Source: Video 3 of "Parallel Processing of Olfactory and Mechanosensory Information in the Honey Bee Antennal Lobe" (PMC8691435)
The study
The authors image the antennal lobe, the first olfactory neuropil, in living, mounted Apis mellifera while delivering clean air, odor or mechanical stimuli to the head, and test how its glomeruli behave.

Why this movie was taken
It belongs to the experiments with a waggle-dance-like stimulus, a small winglet oscillating at 24 Hz in front of the head. Three panels, labelled by stimulus: LF-WAG (winglet plus low airflow, 0.25 m/s), WAG (winglet without added airflow), HF-WAG (winglet plus high airflow, 1.8 m/s). In the protocol airflow lasts 6 s; the winglet moves for 3 s, starting 1.5 s after airflow onset. Neurons are loaded with the calcium dye fura2-dextran, injected into the antenno-cerebralis tracts. Colour shows relative fluorescence change (%), sign-inverted so yellow means higher and blue lower calcium than baseline. Red numbered outlines are identified glomeruli. Acquisition about 10 frames/s, field about 280 µm; no clock is printed, and the movie's timing and any averaging are not stated.

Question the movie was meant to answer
Does calcium in the glomeruli change with each stimulus, where and when, and do the three conditions differ?

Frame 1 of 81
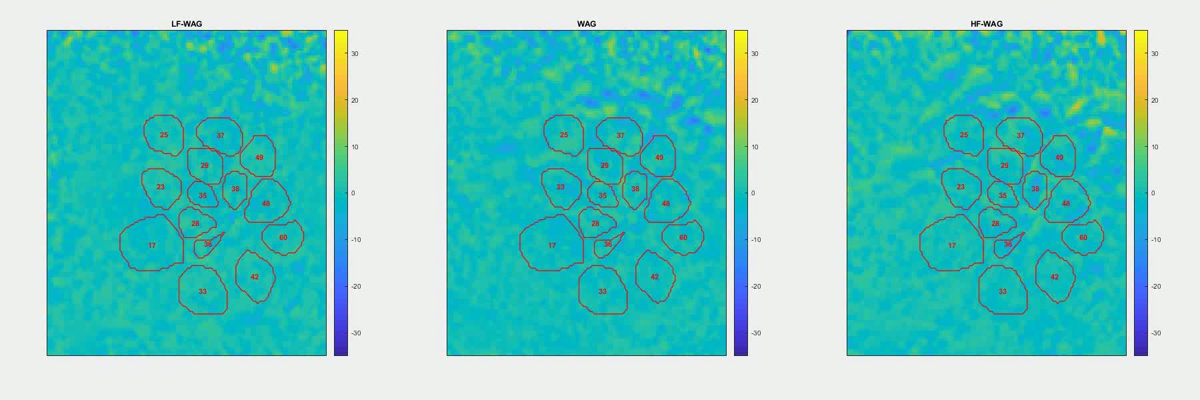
The antennal lobe is the bee's first olfactory relay. Olfactory receptor axons from the antenna converge in its glomeruli, where local interneurons shape their input and projection neurons carry the result through the antenno-cerebralis tracts to the mushroom bodies and lateral horn. Because fura2-dextran was injected into those tracts, it should mainly report calcium in projection-neuron dendrites, the lobe's output cells. Fura-2 dims as it binds calcium at the wavelengths usually used for two-photon work, hence the inverted sign.

The experiment asks whether air movement and a wing-like 24 Hz oscillation, similar to what dance followers feel, also drive this olfactory circuit. The antenna could supply such input through Johnston's organ, whose known targets lie mainly outside the glomeruli, or through mechanosensitivity in the olfactory pathway itself; this frame cannot separate them.

For now the projection neurons sit at baseline. In all three conditions the 14 outlined glomeruli stay close to zero change, and none stands out from its neighbours or the surrounding neuropil. Stronger patches of both signs lie mostly beyond glomeruli 37 and 49, ignore glomerular borders, and are probably noise from weakly loaded tissue or slight movement. The lobe is probably awaiting stimulation, though resting neurons may still fire spontaneously.

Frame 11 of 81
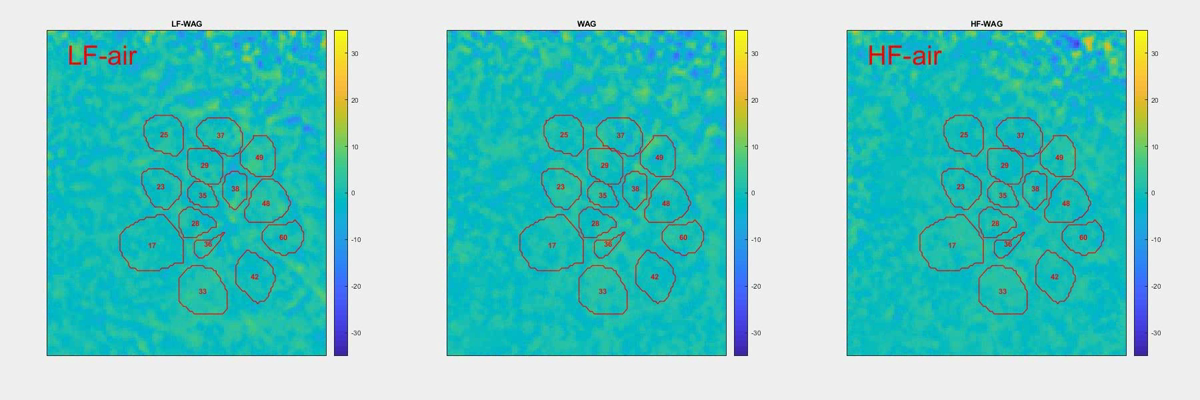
The projection neurons stay at rest through the end of the baseline, and air has only just reached the protocol's "on" point. The airflow label is absent two frames earlier and now marks LF-WAG and HF-WAG, while WAG, with no added air, serves as the still-air comparison. No glomerulus in any condition departs consistently from zero; the faint variation inside the outlines is no larger than the flicker between frames.

This does not yet mean the lobe ignores air. Mechanotransduction takes milliseconds, but the airstream must reach and bend the antenna, and spikes must then build up enough dendritic calcium for fura-2 to report. A response could therefore lag the label by a frame or more.

The ripples of paired opposite sign around the upper glomeruli in HF-WAG disappeared almost at once, and the remaining patches beyond glomeruli 37 and 49 keep changing place and sign. That supports noise or slight movement over sustained neuronal activity.

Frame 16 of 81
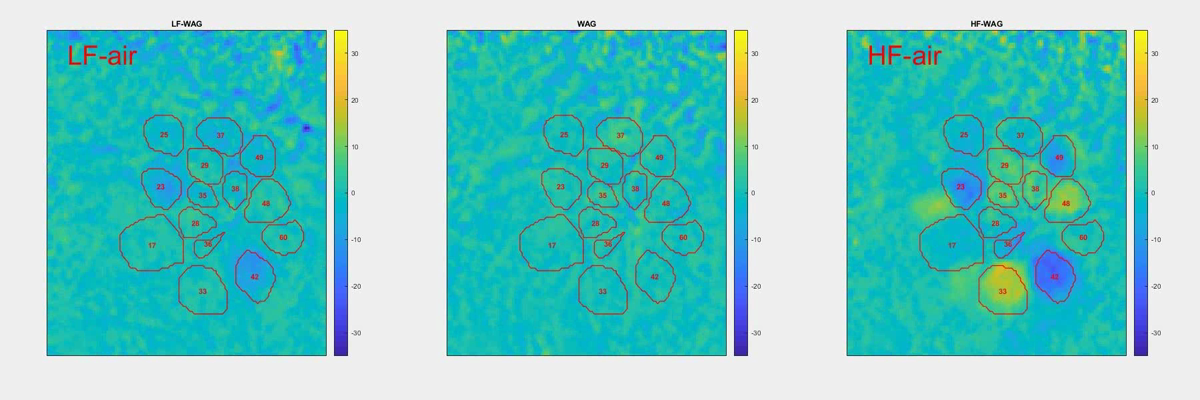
Airflow is now engaging the antennal lobe's output, exciting some glomeruli and suppressing others. In HF-WAG, projection-neuron calcium rises strongly in 33 and 48, more weakly in 29, 35 and 38, and in an unoutlined spot between 23 and 17, while it falls in 42, 23 and 49. These changes emerge about four frames after the air label and build steadily, fitting the expected lag. LF-WAG responds a frame or two later and only with weaker drops, clearest in 42 and 23 and just starting in 49 and 37; still-air WAG stays essentially flat, so the response grows with airflow.

If movie time follows the protocol, the winglet has not started, making this a response to air alone. Opposite signs filling neighbouring glomeruli argue against movement, unlike the brief ripples just after onset, probably a jolt from the air.

The drops imply that resting neurons had calcium to lose, probably through spontaneous firing. GABAergic local interneurons could silence them, though reduced receptor input would look similar. The excitation may come from mechanosensitive olfactory input, but humidity, temperature or trace odor remains possible.

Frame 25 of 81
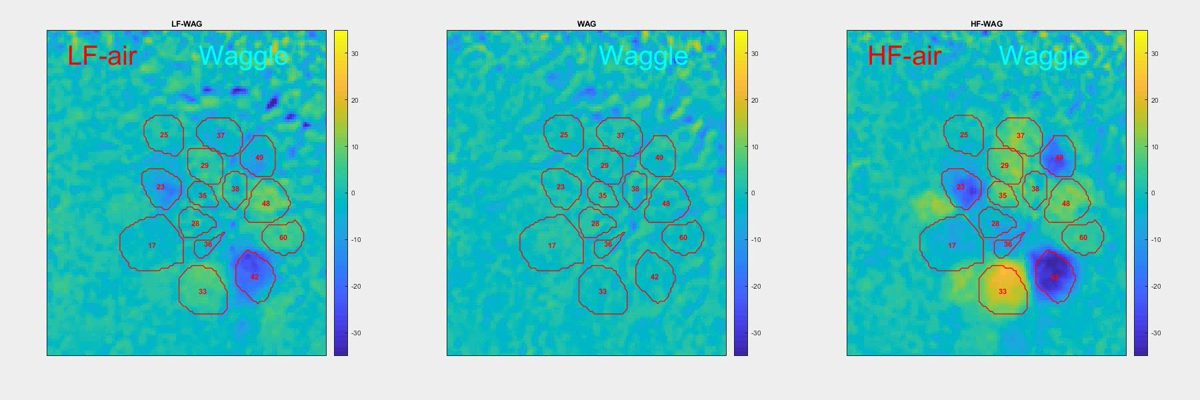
The air response matures into a stable pattern in which the glomeruli keep different time courses. In HF-WAG, projection-neuron calcium reaches a plateau near 18% in 33, while 29, 35 and weaker 38 hold their excitation. Glomerulus 37 joins them only after a small dip, as if inhibition arrives before excitation wins. Calcium peaks early at about 16% in 48, then declines to about 10% while the air continues, probably through receptor adaptation or local inhibition. In 42, calcium sinks to about -30%, while 23 and 49 stay suppressed. The slow deepening in 42 fits calcium being cleared after firing falls.

LF-WAG follows many of the same signs more weakly and later: 42, 23 and 49 fall, then 48, 60 and 33 rise slightly. Glomerulus 37 breaks the pattern, dropping to about -7% and easing only to -4%, opposite to its strong-air excitation. Airflow strength therefore scales part of a shared pattern but can also reverse a glomerulus, perhaps where weak air recruits inhibition before much excitation.

The winglet label has just appeared, 15 frames after air onset, matching the protocol's 1.5 s at roughly 10 frames/s. These changes therefore preceded it and belong to the air. WAG remains nearly flat, but it is too early to judge the winglet's effect.

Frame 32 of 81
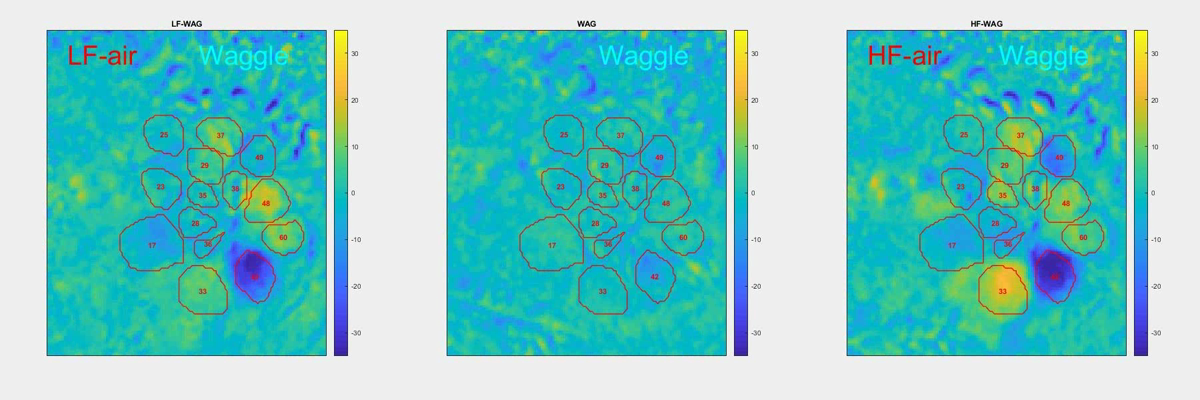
With the winglet labelled on for about seven frames, its input is already reshaping the air response. In LF-WAG, projection-neuron calcium climbs from about 9 to 15% in 48 and doubles in 60, and 37 turns from suppression to excitation within four frames. Glomerulus 42 sinks further, toward its HF-WAG level. Because 48 now appears stronger in LF-WAG than in HF-WAG, airflow strength alone cannot set this pattern.

Glomerulus 23 escapes its suppression in both air conditions, from about -11% to zero in LF-WAG and from -18% to -4% in HF-WAG, beginning two to four frames after the winglet label. In the study's companion recording with air alone, across the same glomeruli, 23 stays near -10% and weak air leaves 37 near zero. Winglet drive is therefore a better explanation than an adapting air response; it may add excitation or relieve local inhibition. By contrast, 49 under strong air only settles to the level it holds with air alone, and 33 keeps its plateau.

WAG shows faint drops in 42 and 49, matching the air-driven sign, so the winglet's own air movement might reach this pathway; they must persist to count. Ripples beyond 37 suggest slight movement, which may distort 37's edge, but its rise recurs over several frames and fits neural activity.

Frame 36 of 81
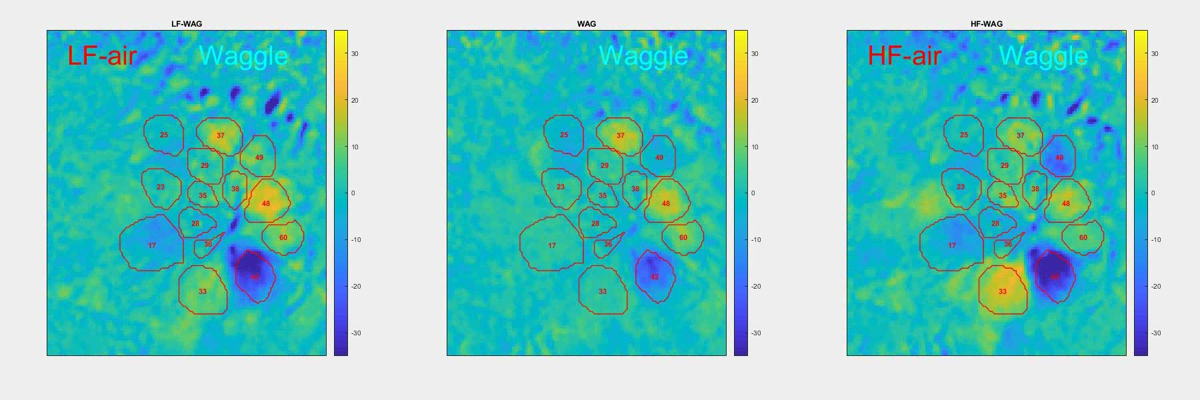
The winglet alone now drives the antennal lobe's output. In still-air WAG, projection-neuron calcium rises to about 15% in 48 and 37 and 10% in 60, while 42 deepens to nearly -20%. The faint drop in 49 persists only weakly, and 25 dips slightly, so still-air winglet drive also has both signs. Glomerulus 33 is barely above baseline.

The WAG response becomes clear seven to nine frames after the winglet label, against four to five in LF-WAG and about four for strong air at its own onset. Perhaps the winglet's weak air movement takes longer to build up in this pathway, or an existing stream carries the disturbance, or an odor from the winglet, to the antenna sooner. Movement still ripples beyond 37, but evenly filled glomeruli of opposite sign argue for neural activity.

In LF-WAG, 48 and 37 strengthen and 49 turns positive. With weak air alone in the companion recording, 48 stays near 9%, 37 near zero and 49 near -13%, so these are winglet effects. In HF-WAG, 48 and 37 stay close to their air-alone levels, as if strong air already occupies those channels, but 23 completes its recovery, so the winglet still gets through in at least one glomerulus.

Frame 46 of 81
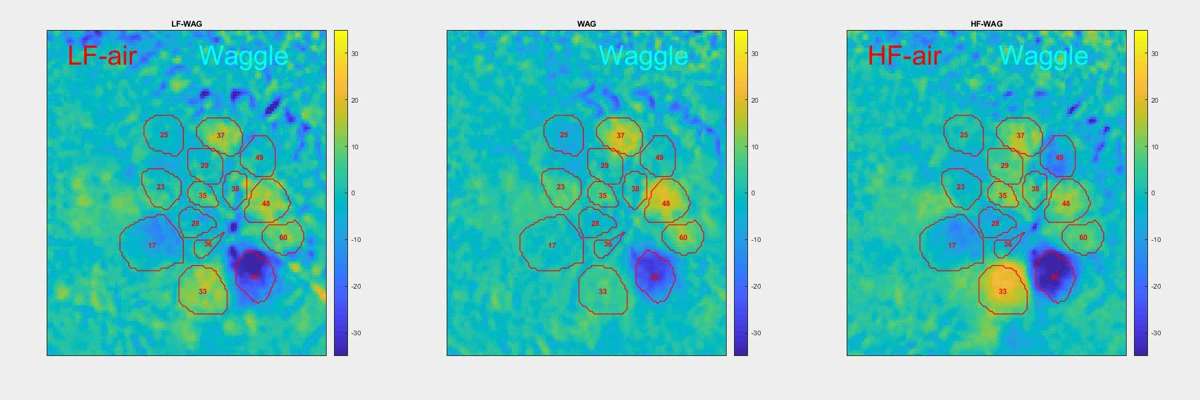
With the winglet still labelled on about two seconds after it appeared, the projection neurons hold a sustained, glomerulus-specific response. In still-air WAG, calcium stays near 15% in 48 and 37 and 10% in 60, while 42 settles near -25%. Glomerulus 33 creeps up to about 5%, 25 stays slightly low, and 23 and 35 are mildly raised. The winglet therefore provides lasting drive, not just an onset signal; this frame rate and calcium's slow clearance cannot resolve individual 24 Hz cycles.

Some glomeruli respond mainly to added air. Glomerulus 17 sits below baseline in both airflow conditions but not in WAG. Glomerulus 33 rises slowly in LF-WAG, above its level with weak air alone in the companion recording, so winglet and weak air probably both feed it; strong air holds its plateau regardless.

In LF-WAG, 37 eases and 49 slips back to baseline. Glomerulus 48 peaks near 20% and then drops over the last two or three frames to about 13%, below WAG, so adaptation or growing inhibition there is tentative. HF-WAG is essentially unchanged, with 23 held near baseline. In both airflow conditions parts of 42 reach the display's lower limit, so deeper inhibition could be hidden.

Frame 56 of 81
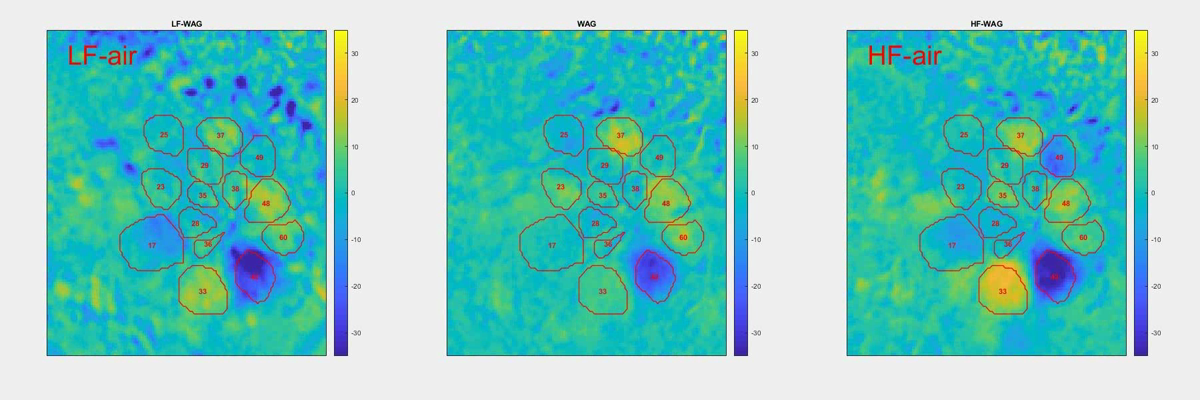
The winglet stimulus ends here, with its label gone after 30 frames, matching the protocol's 3 s, but the lobe's output outlasts it. In still-air WAG, projection-neuron calcium in 48 holds near 18% and then drops by about 40%. That drop starts two or three frames before the label disappears, so it probably began as adaptation or growing local inhibition rather than as an off response, unless label timing or temporal smoothing misleads. Glomerulus 37 has eased only gradually, 33 remains slightly raised and 42 stays near -24%, so these channels do not decay together. Only a frame or two has passed since offset, too little for calcium to clear or for resting firing to return.

The decline of 48 in LF-WAG has proved lasting: it settles at 10 to 13%, not far above its level with weak air alone in the companion recording. Winglet excitation in 48 therefore fades during the stimulus when weak air is present, and only late in still air, while the winglet's relief of 23 persists.

Where air continues, 33 and 42 keep their opposite responses and 17 stays slightly low. In HF-WAG, losing the winglet has no visible effect yet, with 23 still near baseline.

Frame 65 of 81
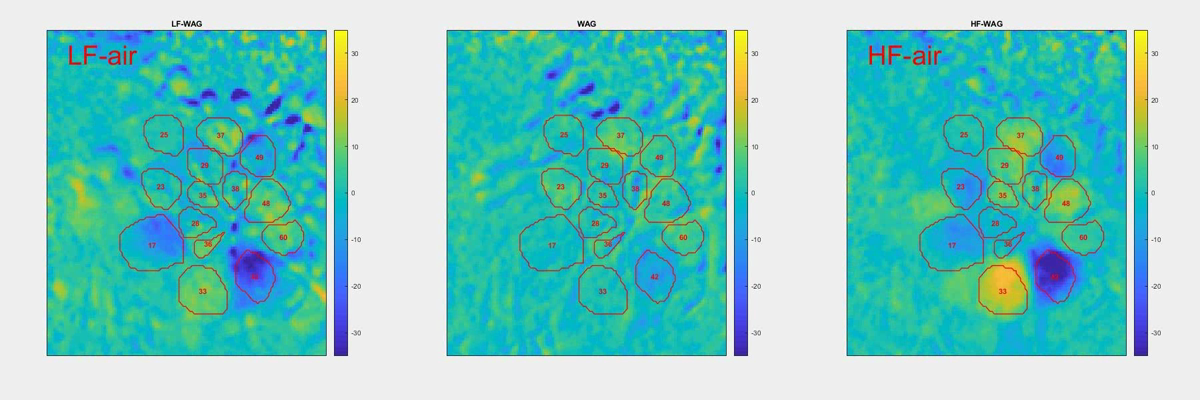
With the winglet still, the lobe's output in still-air WAG returns most of the way to rest. Over about nine frames, roughly a second, 42 climbs from about -24% to -8%, calcium in 48 falls to about 3% and 33 and 25 reach baseline. Glomeruli 37 and 60 lag at about 7 and 6%. Excitation and suppression thus both depend on continued winglet drive. The gradual return probably combines calcium clearance by dye-loaded dendrites with, in 42, resumed resting firing; 42 shows no rebound above baseline so far. Glomerulus 23 alone stays mildly raised, perhaps because the tissue has shifted slightly.

HF-WAG now shows what the winglet had been doing there. Glomerulus 23 sinks steadily from baseline to about -9%, beginning about five frames after the label vanished, so strong air's suppression returns once the winglet stops opposing it. Strong air still holds 33 high and 42 and 49 low.

In LF-WAG, 42 recovers only slightly, 48 weakens, 33 dips and partly rebounds, and 49 and 17 begin to fall. In the companion recording weak air alone holds 42 near -23%, so winglet and air overlap in 42 with less than simple addition.

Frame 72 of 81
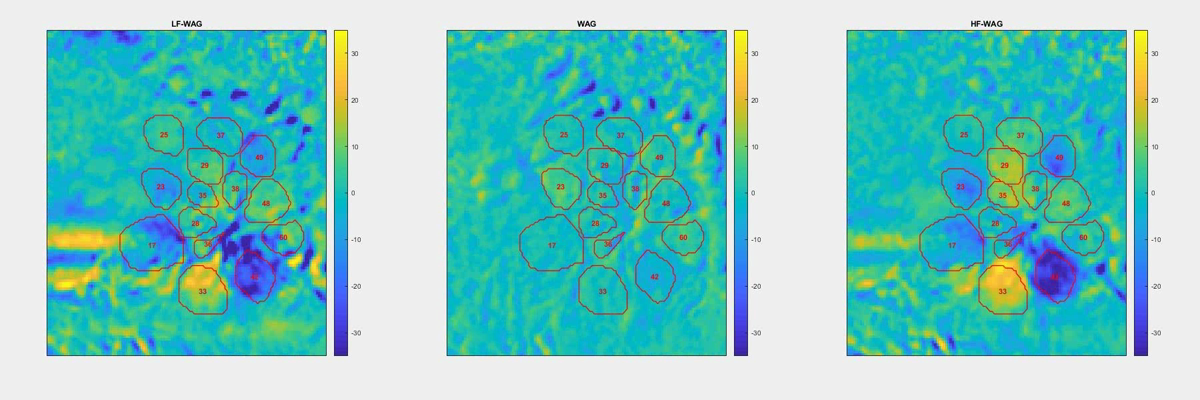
With the winglet gone, the lobe's output swings back toward the air pattern and partly past it. Before airflow ends in LF-WAG, projection-neuron calcium climbs to about 15% in 33, falls to about -10% in 23 and 49, sinks from about -10 to -14% in 17, and drops slightly below baseline in 37, while 29 and 25 rise a little. The return of suppression in 23 and 49 fits removal of a winglet input that had opposed it. But 33 rises, and 17 falls, well beyond their levels with weak air alone in the companion recording, so the circuit also overshoots after the winglet, perhaps through slow inhibition or released excitation.

In HF-WAG, 23 settles at about -12%, close to its level before the winglet had lifted it, and 29 strengthens while 37 and 48 ease. Winglet drive therefore offset air-driven suppression even in strong air.

The air label vanishes about 60 frames after onset, matching 6 s, too recently to show recovery. One frame later, bands along the scan lines cross glomerular borders in both air conditions but not WAG, suggesting a jolt at air shutoff; the sudden changes around 17, 33 and 42 there are unreliable. In WAG, 37 reaches baseline while 42 remains slightly low.

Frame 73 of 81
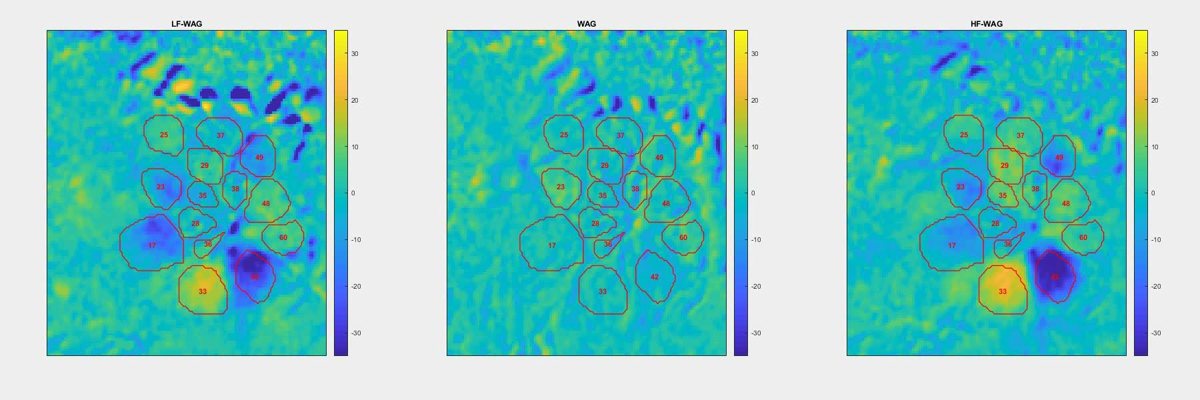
The projection neurons still hold their air response about two frames after airflow ends, so switching off the stimulus has not yet reset the lobe. In both air conditions 33 stays high while 42, 23, 49 and 17 stay low, and in HF-WAG 29 remains raised. This persistence is expected: excitation took about three frames to appear at air onset, and calcium must now be cleared from excited dendrites, while suppressed neurons must resume firing to rebuild theirs.

The bands across glomerular borders vanished within one frame, far too fast for calcium handling, which supports a brief jolt at air shutoff. Without them, LF-WAG's 33 is again evenly raised and 17 is low across most of its area, so those two responses are probably neural. Paired opposite-sign ripples strengthen beyond 37 in LF-WAG, suggesting that the tissue there is still shifting slightly.

WAG is unchanged, with 42 still slightly low. Recovery from air cannot be judged yet.

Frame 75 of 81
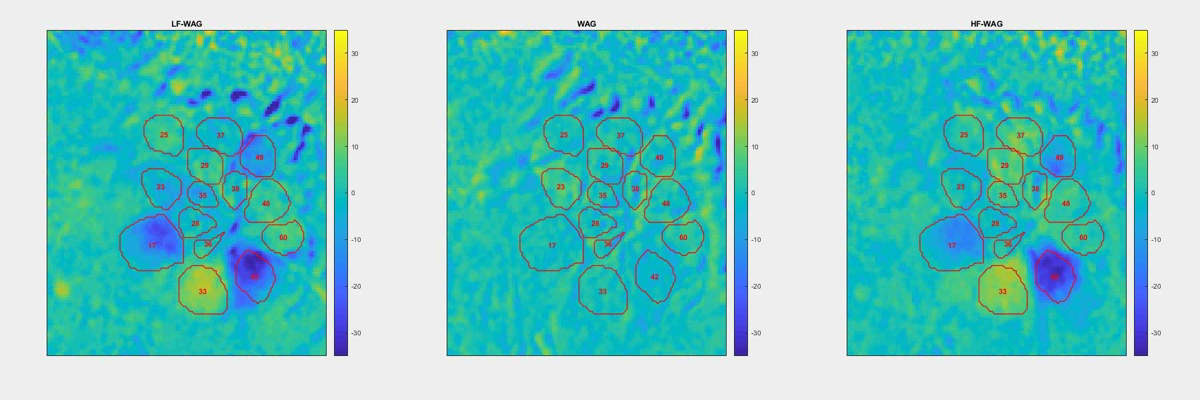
The lobe's output now begins to recover from air, about four frames after it ended, and each glomerulus recovers at its own pace. In HF-WAG, projection-neuron calcium in 33 falls steadily from about 20% to just above 10%, and 48 and 35 ease, as expected if excitatory input has stopped and the dendrites are clearing calcium. LF-WAG's 33 declines less.

Suppression lifts fastest in 23, which nearly reaches baseline in HF-WAG and partly recovers in LF-WAG. In HF-WAG, 42 begins to rise off the display's lower limit and 49 lightens slightly, while 17 stays low in both air conditions. Because 17 starts no deeper than 23 in HF-WAG, response size alone does not explain its lag; its inhibition probably outlasts the air, or its resting firing resumes later.

A slight rise in HF-WAG's 37 could be an off response, but it is too small and too close to the shifting tissue to trust. WAG stays near rest, with 42 faintly low.

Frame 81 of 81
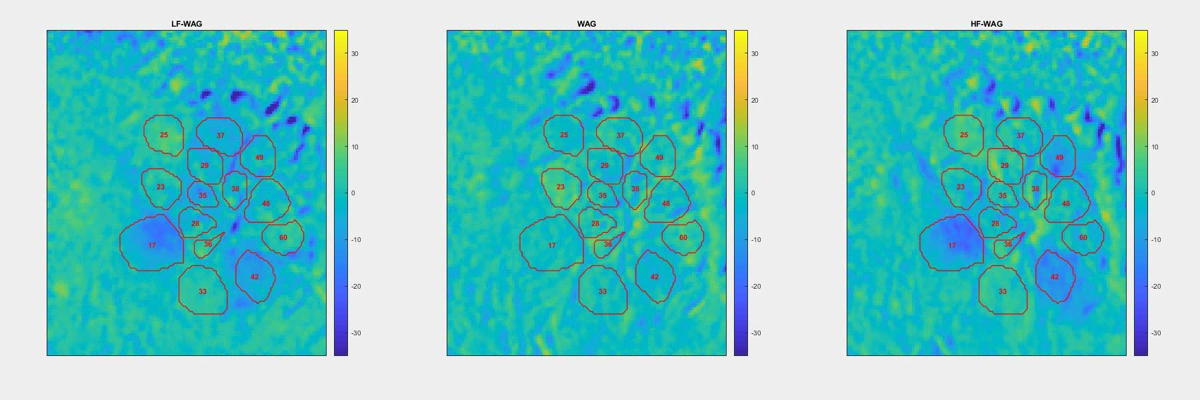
About a second after the air stopped, most of the lobe's output is back near rest. In both air conditions, 33 falls close to baseline as its dendrites clear calcium. Glomerulus 42 climbs steadily over the last six frames, from about -24% to -8% in LF-WAG and from -28% to -12% in HF-WAG, which fits resting firing resuming once inhibition lifts and calcium rebuilding gradually.

Glomerulus 17 behaves differently: it eases only to about -11% in LF-WAG and deepens from about -10 to -13% in HF-WAG. Because 17 also sinks after strong air alone in the companion recording, this belongs to the end of air, not to the winglet. Lasting local inhibition, perhaps with an off component, could explain it; honeybee projection neurons show both long inhibition and off responses to odors [PMC3825135].

Glomerulus 25 moves the other way, standing near 6% in both air conditions, having risen after shutoff in HF-WAG but earlier in LF-WAG. In LF-WAG, 37 and 35 fall to about -6 and -9%, below baseline, so ending a stimulus sets up new small responses. Glomerulus 49 recovers in LF-WAG but stays near -10% in HF-WAG. The possible off response in HF-WAG's 37 faded and is unsupported.

WAG stays near rest, apart from a slightly raised 23. Overall, air and winglet drive distinct but overlapping glomerular patterns, though a purely mechanical origin remains unproven here.

